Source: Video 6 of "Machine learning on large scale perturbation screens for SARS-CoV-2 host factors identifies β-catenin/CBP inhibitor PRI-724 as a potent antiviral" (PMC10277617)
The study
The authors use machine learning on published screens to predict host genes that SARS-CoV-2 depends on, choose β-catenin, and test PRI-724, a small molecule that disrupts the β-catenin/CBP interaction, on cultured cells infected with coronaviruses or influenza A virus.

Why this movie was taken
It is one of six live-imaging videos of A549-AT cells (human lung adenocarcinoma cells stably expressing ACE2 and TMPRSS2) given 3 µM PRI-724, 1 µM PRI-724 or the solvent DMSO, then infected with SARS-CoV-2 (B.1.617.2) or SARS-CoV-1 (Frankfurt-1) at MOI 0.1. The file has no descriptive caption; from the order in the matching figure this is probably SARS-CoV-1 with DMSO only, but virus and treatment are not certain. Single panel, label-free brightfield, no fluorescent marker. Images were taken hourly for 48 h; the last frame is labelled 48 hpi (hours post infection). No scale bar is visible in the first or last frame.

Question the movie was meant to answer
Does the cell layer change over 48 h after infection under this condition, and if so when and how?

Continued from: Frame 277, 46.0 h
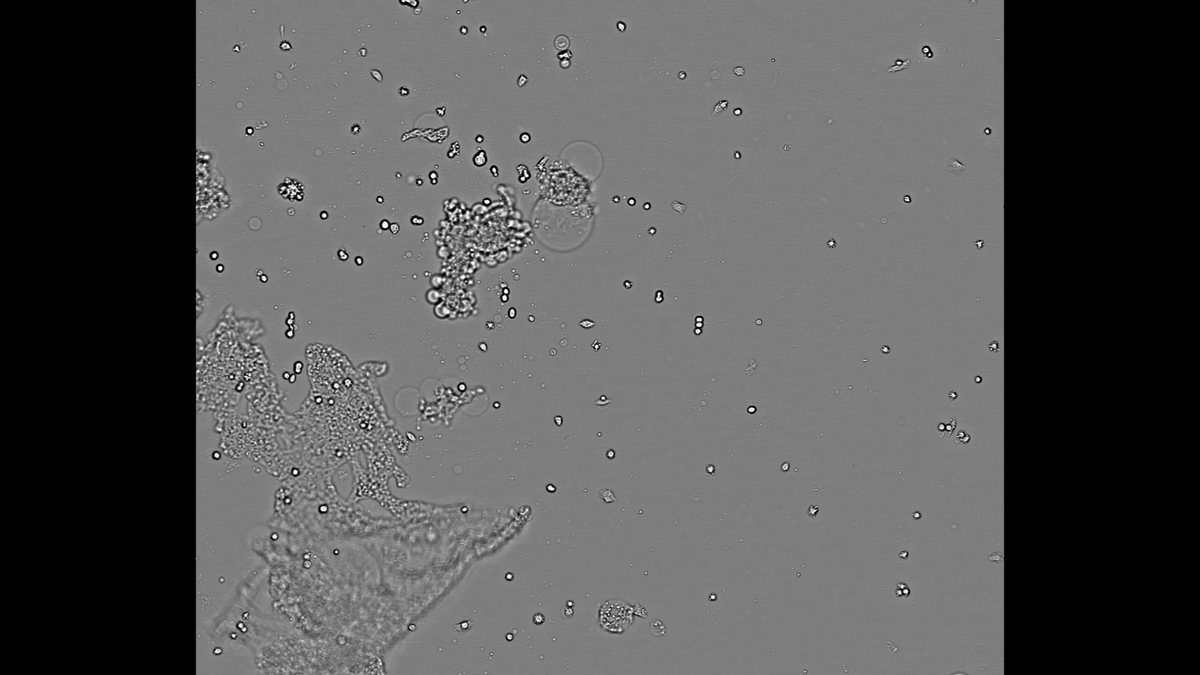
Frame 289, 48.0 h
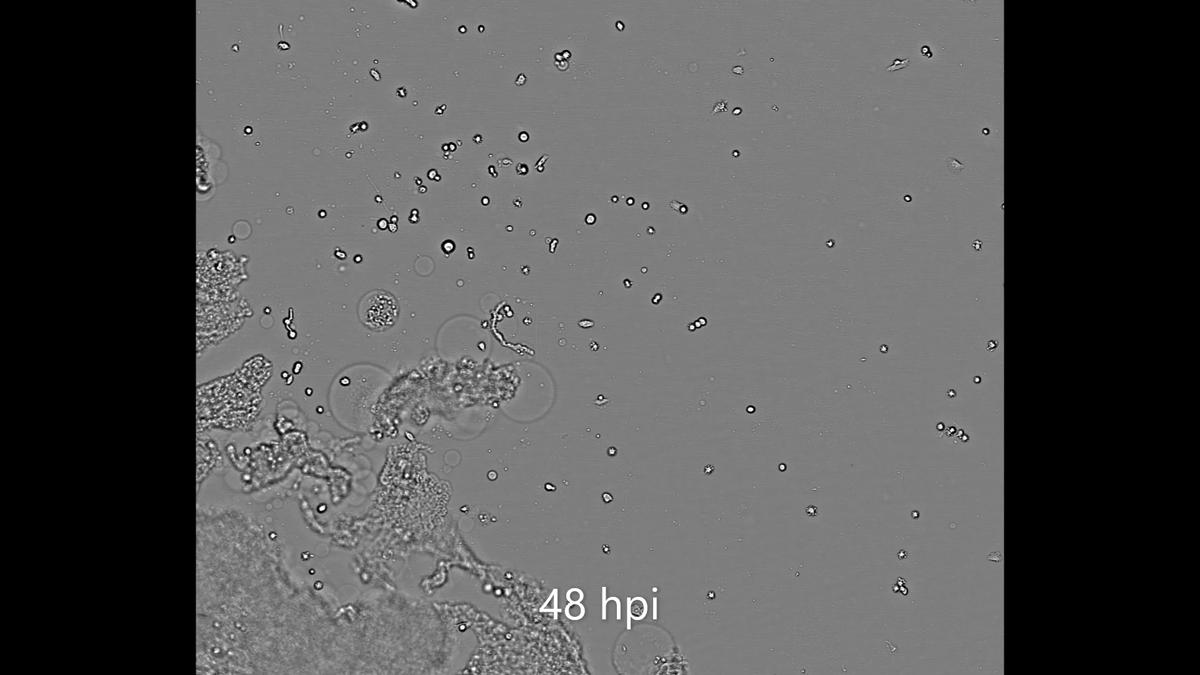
The detached syncytial wreckage is probably in late membrane failure, while the last anchored cells keep dying. By 48 h a curved mass carries several pale balloons nearly as wide as its body, and a granular disc sits inside a separate thin envelope. Membrane lifting off condensed cytoplasm as water enters would explain both. The blistered waisted piece is no longer recognisable, and a cobbled raft crosses the upper right only at 47 h, so drift still replaces pieces hourly and no single blister's growth can be timed.

One anchored flat cell in the bare centre, still spread at 47 h beside a vesicle, becomes a compact refractile body at the same site by 48 h, with no daughters. Some spindle and flat cells persist, but none recolonises the substrate.

The layer thus changed locally from about 16–18 h, probably fused by 31 h, and detached at 38–41 h. Attributing this to SARS-CoV-1 without drug requires the well's identity and an uninfected control.

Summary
A549-AT cells carry ACE2 and TMPRSS2, so coronavirus spike made by an infected cell can both spread virus and, in other work, fuse that cell with its neighbours. For about 15 h the sheet stayed closed. Round, mostly dividing cells peaked at 5–8 h, fell back by 12–13 h and kept turning over at a lower rate, while any infection remained invisible. At 16–18 h a borderless patch spread, other cells contracted locally and a first small hole opened. Cell outlines then gave way to continuous granular cytoplasm, probably syncytia: strongly outlined area fell from about nine tenths of the field at 20 h to half at 26 h and a third at 31 h. One contracted piece came off as early as 21–23 h. Holes widened under probable tension; a few shrank, so some cytoplasm may have been alive at 34 h. Narrow bridges failed at 36–37 h, and the connected layer slid, tore and detached at 38–41 h, probably through actomyosin tension, elastic recoil and, once loose, medium flow. Floating pieces carried large membrane balloons by 48 h, and some separately anchored cells shrank, without regrowth.

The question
The movie clearly shows that the layer changes and when, but only partly shows how. The sheet is intact at 0 h, locally altered by 16–18 h, largely borderless by 31 h, perforated and contracting at 37 h, and almost entirely off its original substrate at 41 h, when bare area exceeds four fifths of the field. Wreckage at 48 h is drifting material, not recovery. Fusion followed by tearing and detachment is the best reading, but without membrane, nuclear or viral markers it remains an inference. Among the five companion videos, two keep a closed sheet to 48 h and one opens mainly after 41 h, so such collapse is not inevitable in this culture. Round cells stay numerous to about 8–11 h here and in one companion, but decline within about 3–6 h in the other four. CBP/β-catenin inhibition lowers proliferation in other cells (PMC8147379), so this hints that this well had no drug. It is indirect: the wells are not captioned, and no uninfected control is shown, so neither the virus nor the effect of PRI-724 can be read from this movie alone.

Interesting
1. Apart from the early piece, the layer lost most borders by 31 h but stayed mostly attached until 38–41 h. Fusion may create one mechanically coupled sheet in which a few failed anchors unload onto the rest. I am moderately confident. Traction-force imaging with membrane and nuclear markers, plus a fusion inhibitor or blebbistatin added after fusion, would test this.

2. Scattered cells stayed anchored when the sheet left, and some shrank later. They may have escaped fusion through low ACE2 or absent infection, or may already have been dying. Their separate attachment is well supported, its cause is not. ACE2 and viral-antigen staining with a viability dye at 41 h would separate these options.

3. Detached pieces carried balloons, some nearly as wide as their bodies by 48 h. Osmotic swelling during lytic death is plausible, and spike/ACE2 syncytia bubble and rupture through gasdermin E in other work (PMC8384103), but drift prevents following single balloons here; confidence is low to moderate. Permeability dye, LDH release, gasdermin and MLKL assays, and osmotic protectants would test it.

